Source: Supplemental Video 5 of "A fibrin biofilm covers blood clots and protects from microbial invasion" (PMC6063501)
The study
The authors examine how fibrin is arranged where a clot meets the air, using human blood, plasma and purified fibrinogen as well as mouse wounds, and ask how that surface forms and what it does.

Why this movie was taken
It is one of the films of clot formation and breakdown. A cell-free clot was made from purified human fibrinogen (1 mg/ml) with thrombin and calcium. Green is Alexa Fluor 488-labelled fibrinogen, added as a tracer, so it shows fibrin(ogen). Once the clot had formed, tPA (85 ng/ml) and plasminogen (25 µg/ml), which together generate the fibrin-cutting enzyme plasmin, were added and imaging began immediately. Single panel: 3D confocal view of the clot edge, with a sheet (film) at the air-liquid interface and a fibre network behind it. Axes: 210 × 210 × 20 µm. The printed clock runs from 0 to 570 s; the methods give one z-stack every 60 s, which may not match the movie's frame spacing.

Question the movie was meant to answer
How do the surface film and the fibre network each respond to tPA and plasminogen over time?

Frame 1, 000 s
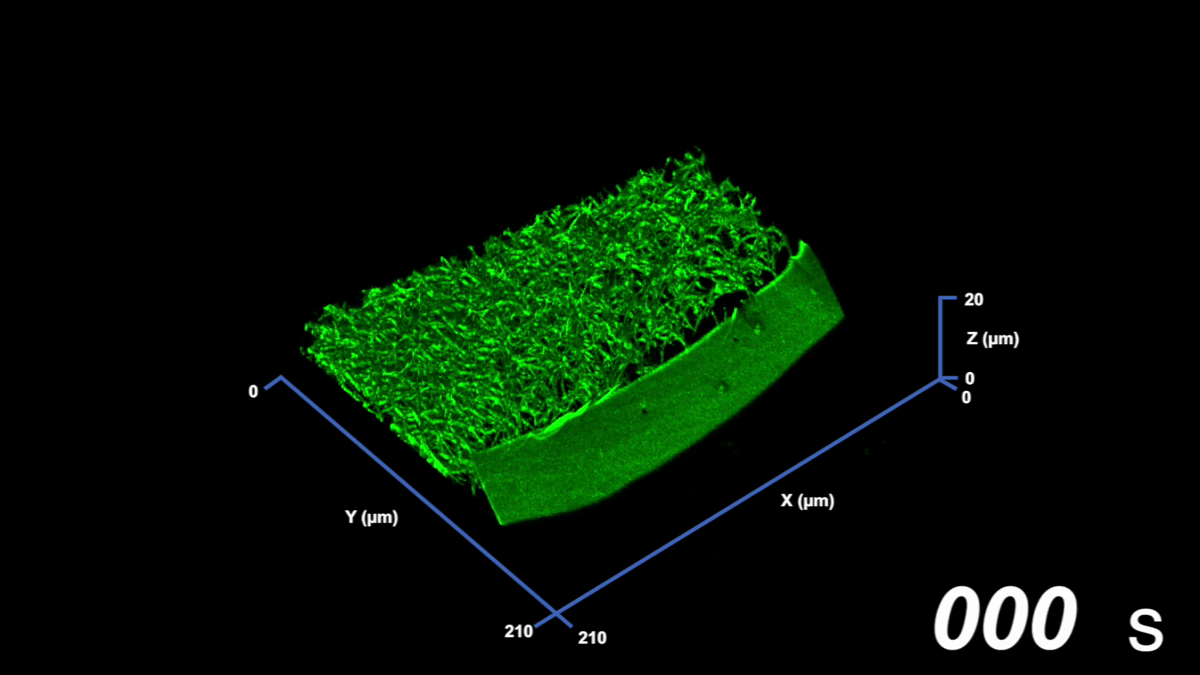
This is a clot reduced to its protein scaffold. Thrombin has clipped fibrinopeptides from fibrinogen, and the resulting monomers have assembled into protofibrils that bundle into branching fibres. With no platelets or other cells present, any structure here comes from fibrin itself and the conditions it polymerised in. Two forms coexist: a porous fibre meshwork in the interior and, where the clot meets air, a thin, nearly continuous fibrin sheet.

The experiment now adds the lytic system. In other work, tPA and plasminogen both bind fibrin, which speeds plasmin formation on its surface. Early cuts expose C-terminal lysines that recruit more plasminogen, so lysis tends to accelerate after a lag. The question is whether film and fibres, built from the same protein, are equally vulnerable. Labelled fibrin should lose signal as it dissolves into fragments that diffuse away.

At time zero both structures look essentially undigested. Fibres are dense and sharply defined, while the film is smooth and even, interrupted only by a few tiny pores or defects. Fibres span to its inner face, suggesting the two are physically joined, although gaps separate them in places. Because imaging began as the enzymes went in, these gaps probably arose during clot formation rather than lysis.

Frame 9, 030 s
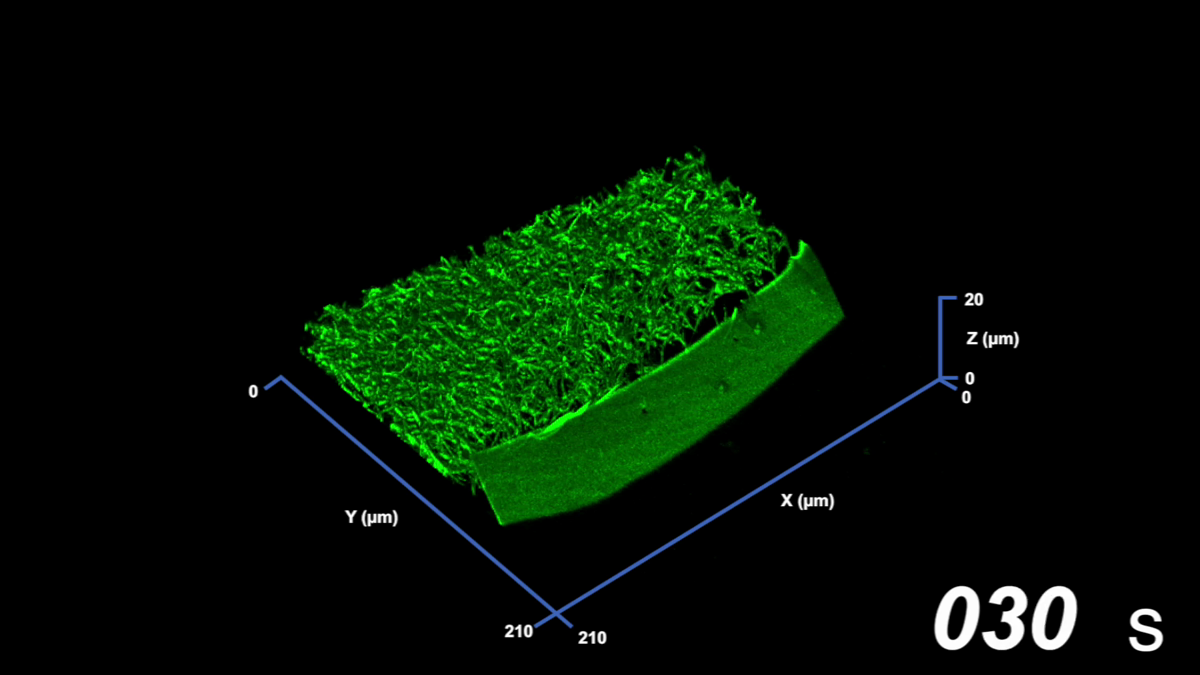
Neither form of fibrin has changed its structure in the first 30 s: every fibre keeps its place and sharpness, the film keeps the same few pores, and the gaps behind it have not grown, which fits their having formed during clotting. The one change is brightness. Film and fibres both lose roughly a tenth of their signal in a single step at 30 s.

That shared loss is not yet a sign of lysis. Plasmin could be releasing a little labelled fibrin everywhere, but bleaching, dilution by the added liquid or a display change would dim both forms in the same way.

The stillness does not show that the fibrin is resistant either. The enzymes probably still have to diffuse in, bind and convert enough plasminogen to plasmin, and a fibre many protofibrils thick can take many cuts before it severs. The fine grain of the film is also the same as at time zero, as if little or no new structural information had been collected, so this interval cannot set the length of the lag.

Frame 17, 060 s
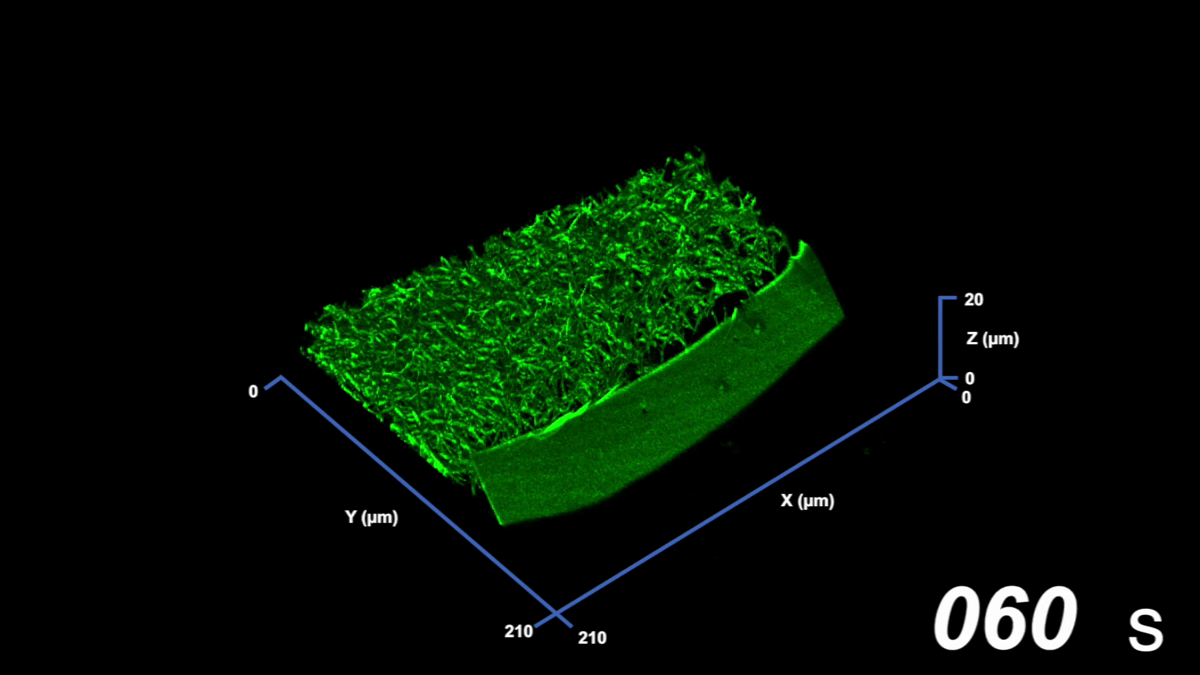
Both forms of fibrin are still structurally intact one minute after the enzymes went in. The fibres keep their density and branching, the film stays continuous with the same few pores no wider, and the attachments and gaps between film and meshwork are unchanged. Plasmin has therefore not yet severed enough fibrin to open either structure at this resolution.

The clot has dimmed further, again in one step. The film is now a fifth to a quarter fainter than at the start and the fibres nearly as much, with no thinning front or new hole. Release of labelled fragments could do this, but because film and network dim almost together, bleaching, dilution or display scaling would look much the same, so I would not call it lysis.

The lag itself is weakly supported. Even the finest grain of film and fibres is the same as at time zero, so the views at 0, 30 and 60 s may carry little independent structural information. Plasmin is probably still building up on the fibrin, and nothing yet separates the film's susceptibility from that of the fibres.

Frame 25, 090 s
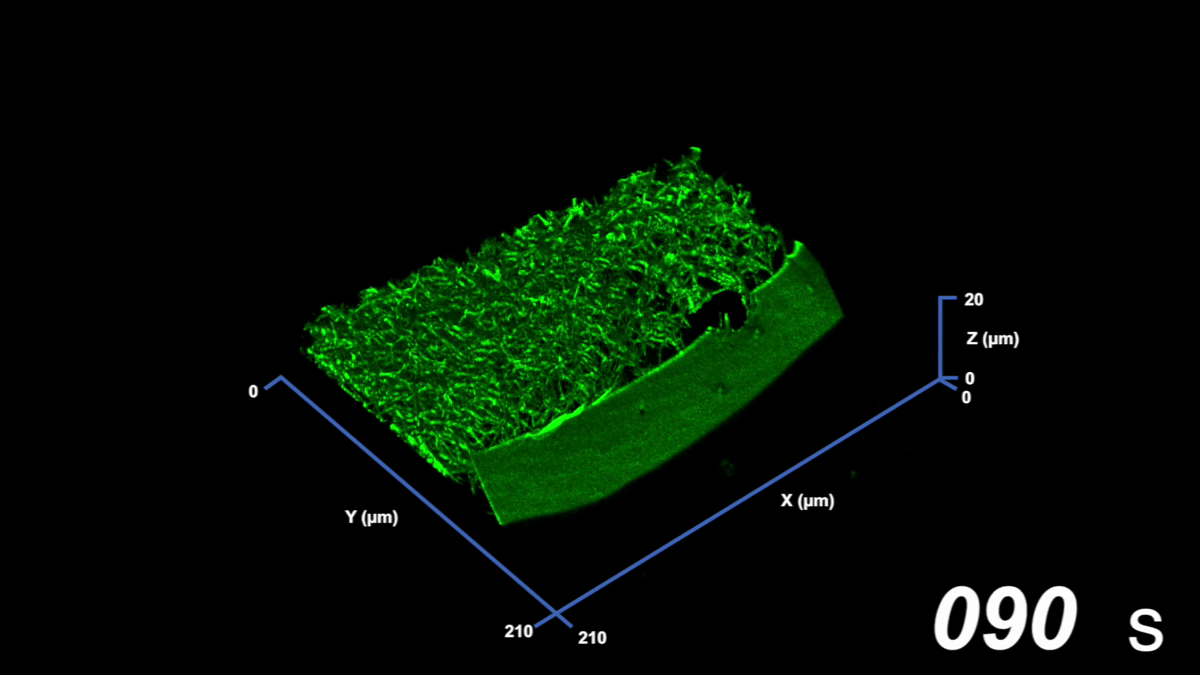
The clot gives way at one weak spot, and both forms of fibrin yield there in the same step. The existing gap behind the film, near one end of the sheet, has about doubled in area, and the film's rim beside it has been cut back by several micrometres where the sheet already looked thin and pitted. A few strands still stand on the notched rim. This is the first structural change that fits plasmin severing fibrin, and a spot that was open and thin from the start would offer easy enzyme entry and few load-bearing strands.

The rest of the meshwork stays dense, but it has shifted away from the opening: about half a micrometre at the far, uncut end and two to three near the cavity. A drifting specimen would move everything equally. A shift that grows toward the hole is what a stretched elastic network does when it loses an anchor, and single fibrin fibres cut by plasmin are known to recoil [PMC10081780].

Elsewhere the film stays continuous, with no clear widening of its pores. Film and fibres open together here, so this site gives no hint that either is more vulnerable. The opening appears in a single step, so its true speed is unknown.

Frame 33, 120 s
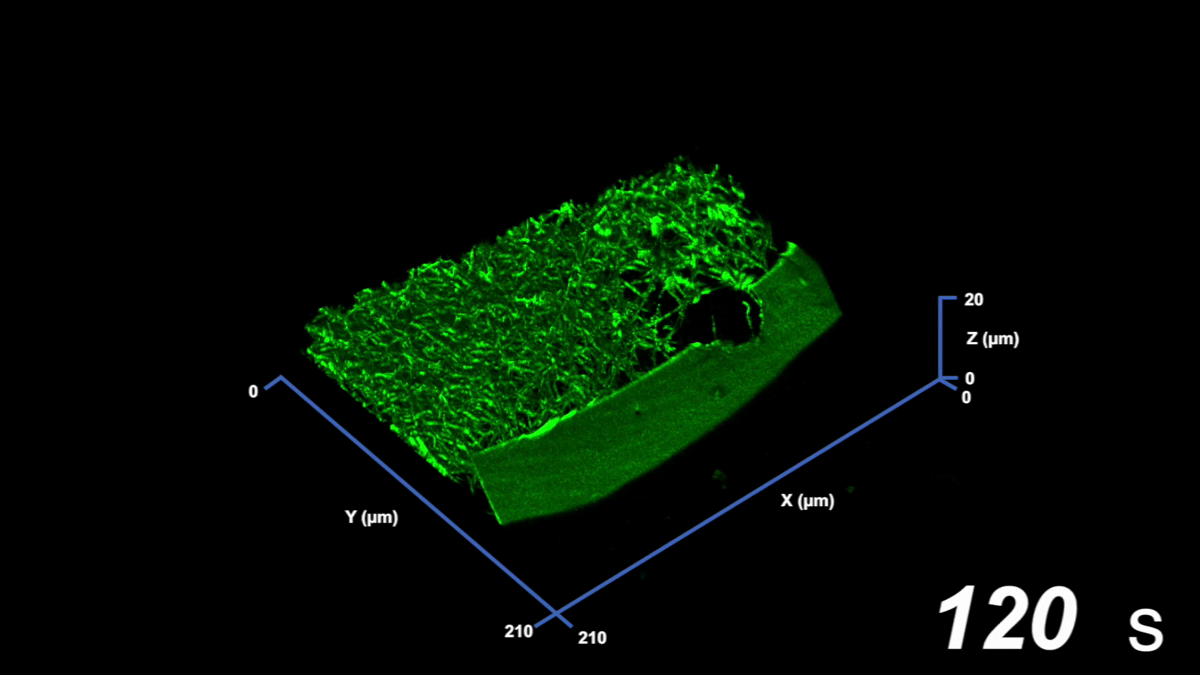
Lysis is spreading outward from the first weak spot into both forms of fibrin. The cavity behind the film has more than doubled in area, and the meshwork bordering it is looser, with fibres gathered into thicker, brighter clumps. A couple of thin strands still stand in the cavity, while fibres farther along the clot remain dense.

The remaining network has moved again away from the opening, by about a micrometre at its far end and three to four near the cavity, and the film beside it has followed by one or two. Stored tension is therefore probably pulling the hole open: as plasmin severs strands, the freed fibres recoil and bundle, which enlarges the gap faster than dissolving each fibre could.

The film's notch, first seen at 90 s, is deeper and wider, with a scalloped rim. Some sheet has been cut away, or has folded after losing its fibre anchors. The rest of the sheet is continuous and its small pores have not clearly widened. The change arrives in one step just before 120 s, so sampling still hides which form was cut first.

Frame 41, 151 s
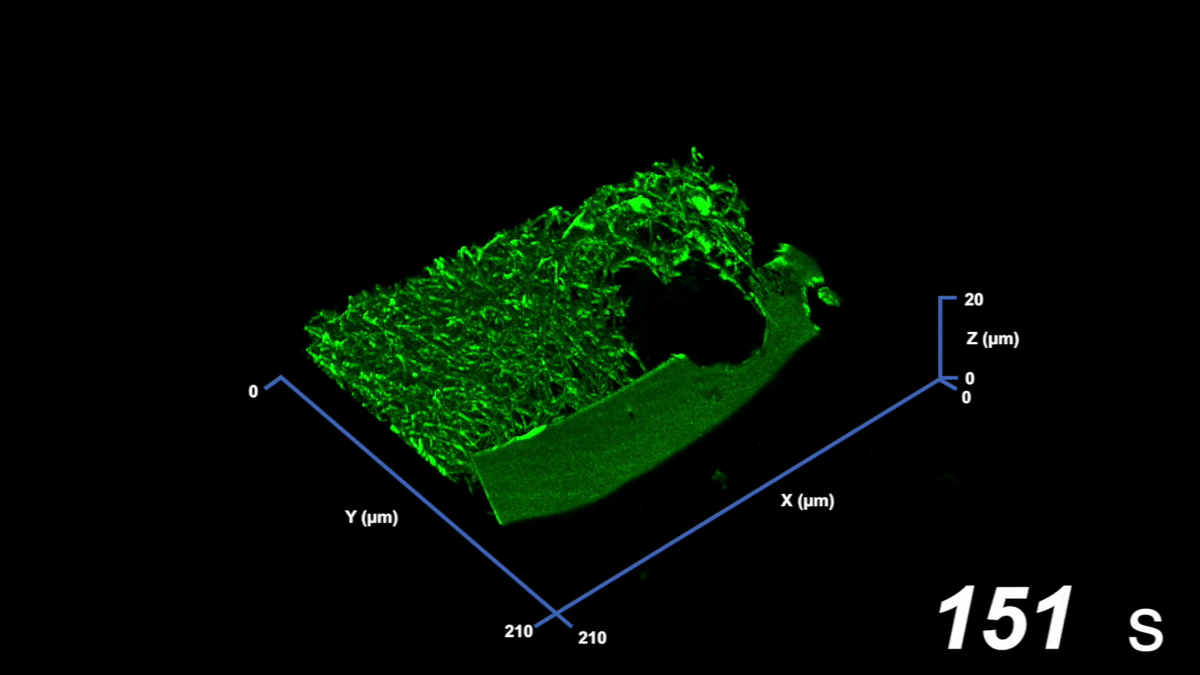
Lysis has moved from loosening the meshwork to removing a whole region of it. The cavity has expanded several-fold, mostly into the fibre network, and the bridging strands are gone. Fibres along its border are drawn into bundles that partly follow the rim, consistent with cut, tensed strands retracting. As each strand fails, its load probably passes to neighbours already weakened by plasmin, so the opening can outpace simple dissolution.

The film is now clearly failing at the same end. Its notch is deeper, a patch beyond it looks frayed and perforated, and the outer edge is bitten in, with a small piece curled or breaking away. The film is therefore not plasmin-proof, though the pull of the retracting network may help tear it. Away from this end, the sheet stays continuous and its small pores have not clearly widened.

Abrupt changes near 90, 120 and 150 s suggest new data about every 30 s on this clock, rather than the 60 s I had allowed for.

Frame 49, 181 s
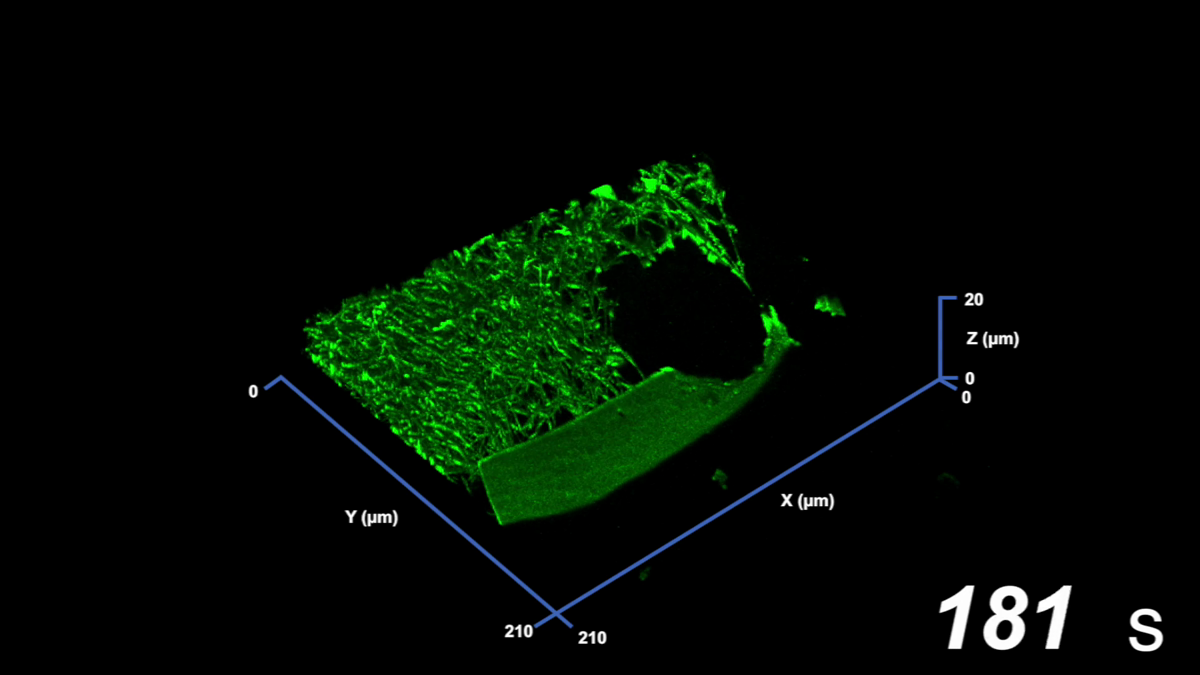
The film has now been severed at its weakened end. The frayed, perforated patch beyond the notch is gone, and what remains tapers to a narrow strip ending in a bright, crumpled tip. The piece that was breaking away at 151 s now lies beyond it as an isolated fragment. Plasmin probably thinned this strip until it tore. The bright tip looks like sheet that has folded or recoiled, and the missing film could have dissolved, drifted off or collapsed into it.

The cavity has grown again, and the fibres on its far side are drawn into a long bundle that tapers toward the torn tip and stops just short of it, with only faint specks between. The straight, converging strands suggest that they recently carried load between network and film, and that this link has just parted or become too thin to see. The meshwork nearby is sparser, and more open spaces have appeared just behind the intact film, so fibre loss is no longer confined to the cavity.

Away from the tear, the film remains continuous and its small pore has not clearly enlarged. The sheet is so far being lost from its exposed edges, while the network opens from within.

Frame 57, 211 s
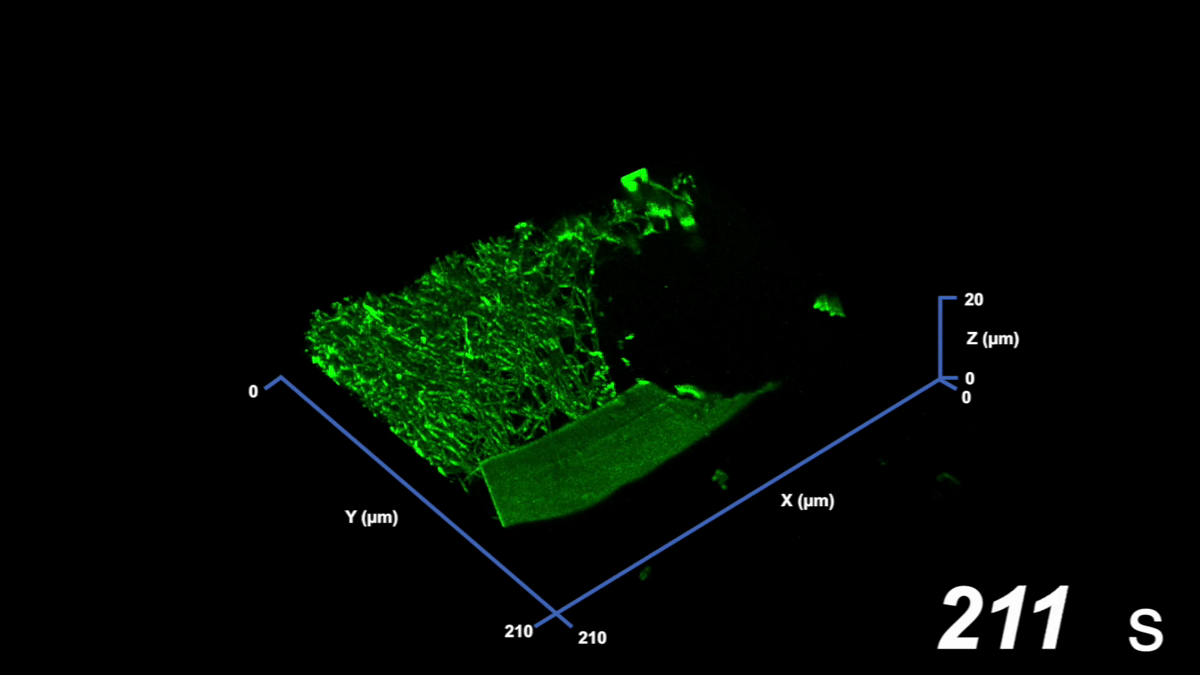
The far side of the cavity has now failed, so the hole has become an open end of the clot. The fibre bundle that tapered toward the torn film is gone, and the network's far corner is reduced to a few bright clumps. With its tie to the film already parted or nearly so, the bundle probably recoiled, dissolved or drifted off as its remaining roots were cut. This comes in one step just before 211 s, so I cannot see which gave way first.

The new network border is sparse, with long strands drawn along it and short clumps near the film, suggesting partly digested fibres under redistributed tension. The surviving meshwork has again moved away from the opening, most where it is nearest the hole.

The film has lost its crumpled tip and now tapers to a ragged point. A bright roll on its inner edge suggests that the sheet curls where its anchors fail. A faint lengthwise crease near that edge may be a fold, or film that moved while the stack was being taken. Its main expanse stays continuous, while the network has lost far more. The detached fragment persists, so severed fibrin need not dissolve quickly.

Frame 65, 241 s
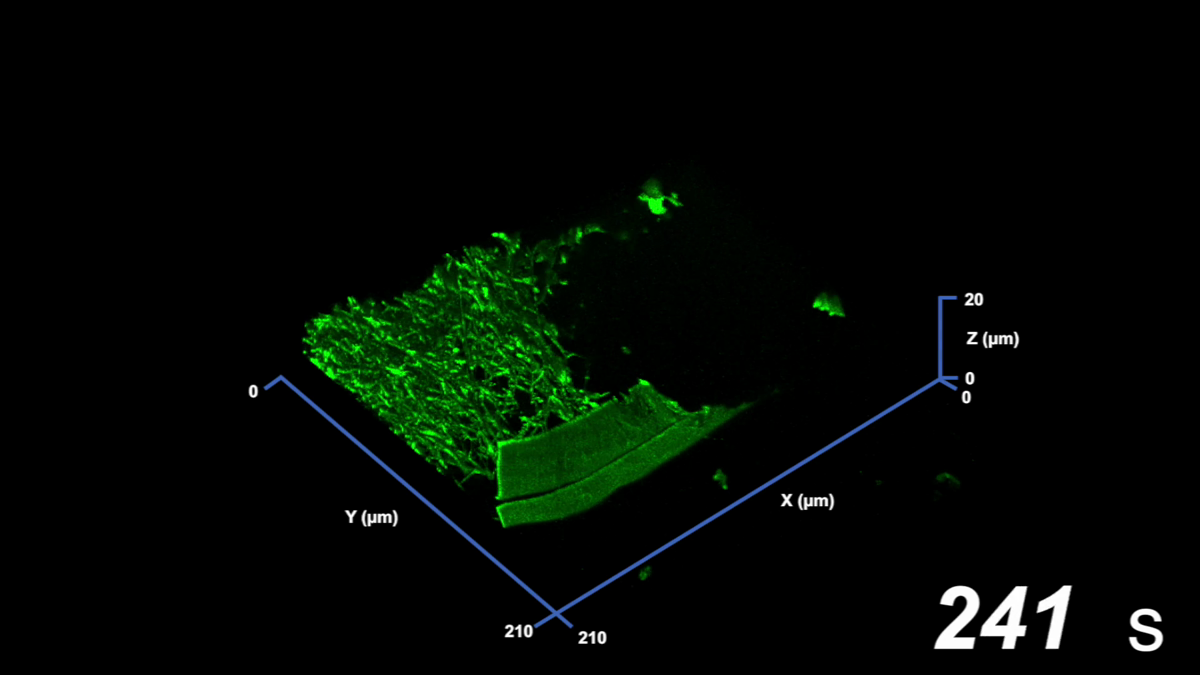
The film is now moving as a sheet while its fibre supports are cut. Its upper part has swung into a new position, with its cut end upright instead of slanted, while the lower strip still lies where the film lay at 211 s. A dark, narrow slit separates the two. The slit keeps nearly the same height, about 7 to 9 µm above the film's lower edge, along most of its length, and it does not follow the crease of 211 s, which lay nearer the inner edge. A line parallel to the imaging planes is what a sheet would show if it jerked sideways partway through a stack, so the slit is probably a step in the recording caused by real movement. A true tear at that height is possible but less likely. Each strip still looks smooth and continuous.

Such a jerk would make sense if one of the anchors holding the film under tension had just failed.

The network has retreated further. The long strands along its border are gone, only one large clump remains at the far corner, and the surviving fibres look shorter, with wider spaces behind the film. Cutting is thus probably now fragmenting the meshwork internally as well as eroding its border.

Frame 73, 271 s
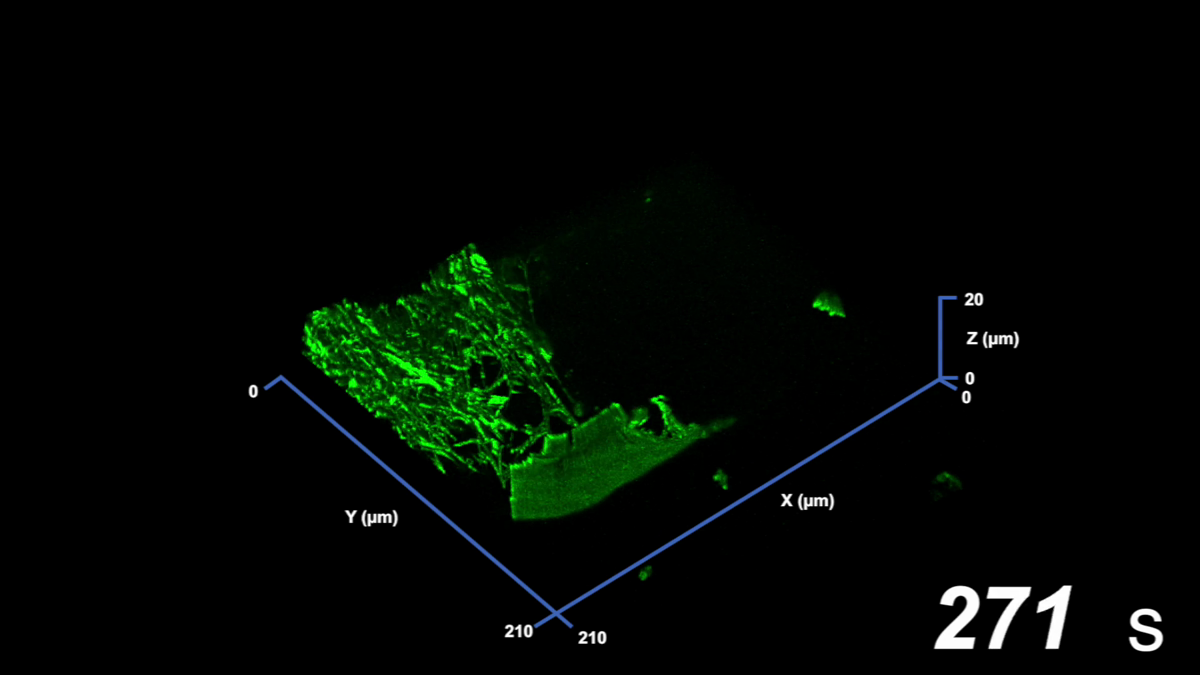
The remaining network is collapsing into fewer, coarser bundles. Its far corner and last large clump are gone, and rounded holes have opened behind the film, with thick, bright fibres gathered between them. Shortened, scattered fibres dominated at 241 s, so this coarsening probably reflects plasmin cutting cross-connections, letting the freed strands recoil and stick together. Brighter bundles therefore mean gathered fibrin, not new fibrin.

The film's inner rim has been lost along part of its length and is now notched and stepped where strands meet it, with a curled, perforated piece at the free end. Long strands still run from the network border to this edge, so pull from the fibres probably helps tear a digested sheet.

The slit of 241 s has vanished, yet the film's outer edge is where it was, so no outer strip has detached. The whole sheet now has the upright end that only its upper part showed before. This fits a film that shifted during the earlier stack rather than one that split. Its remaining expanse is still smooth and continuous, while the network behind it is increasingly open.

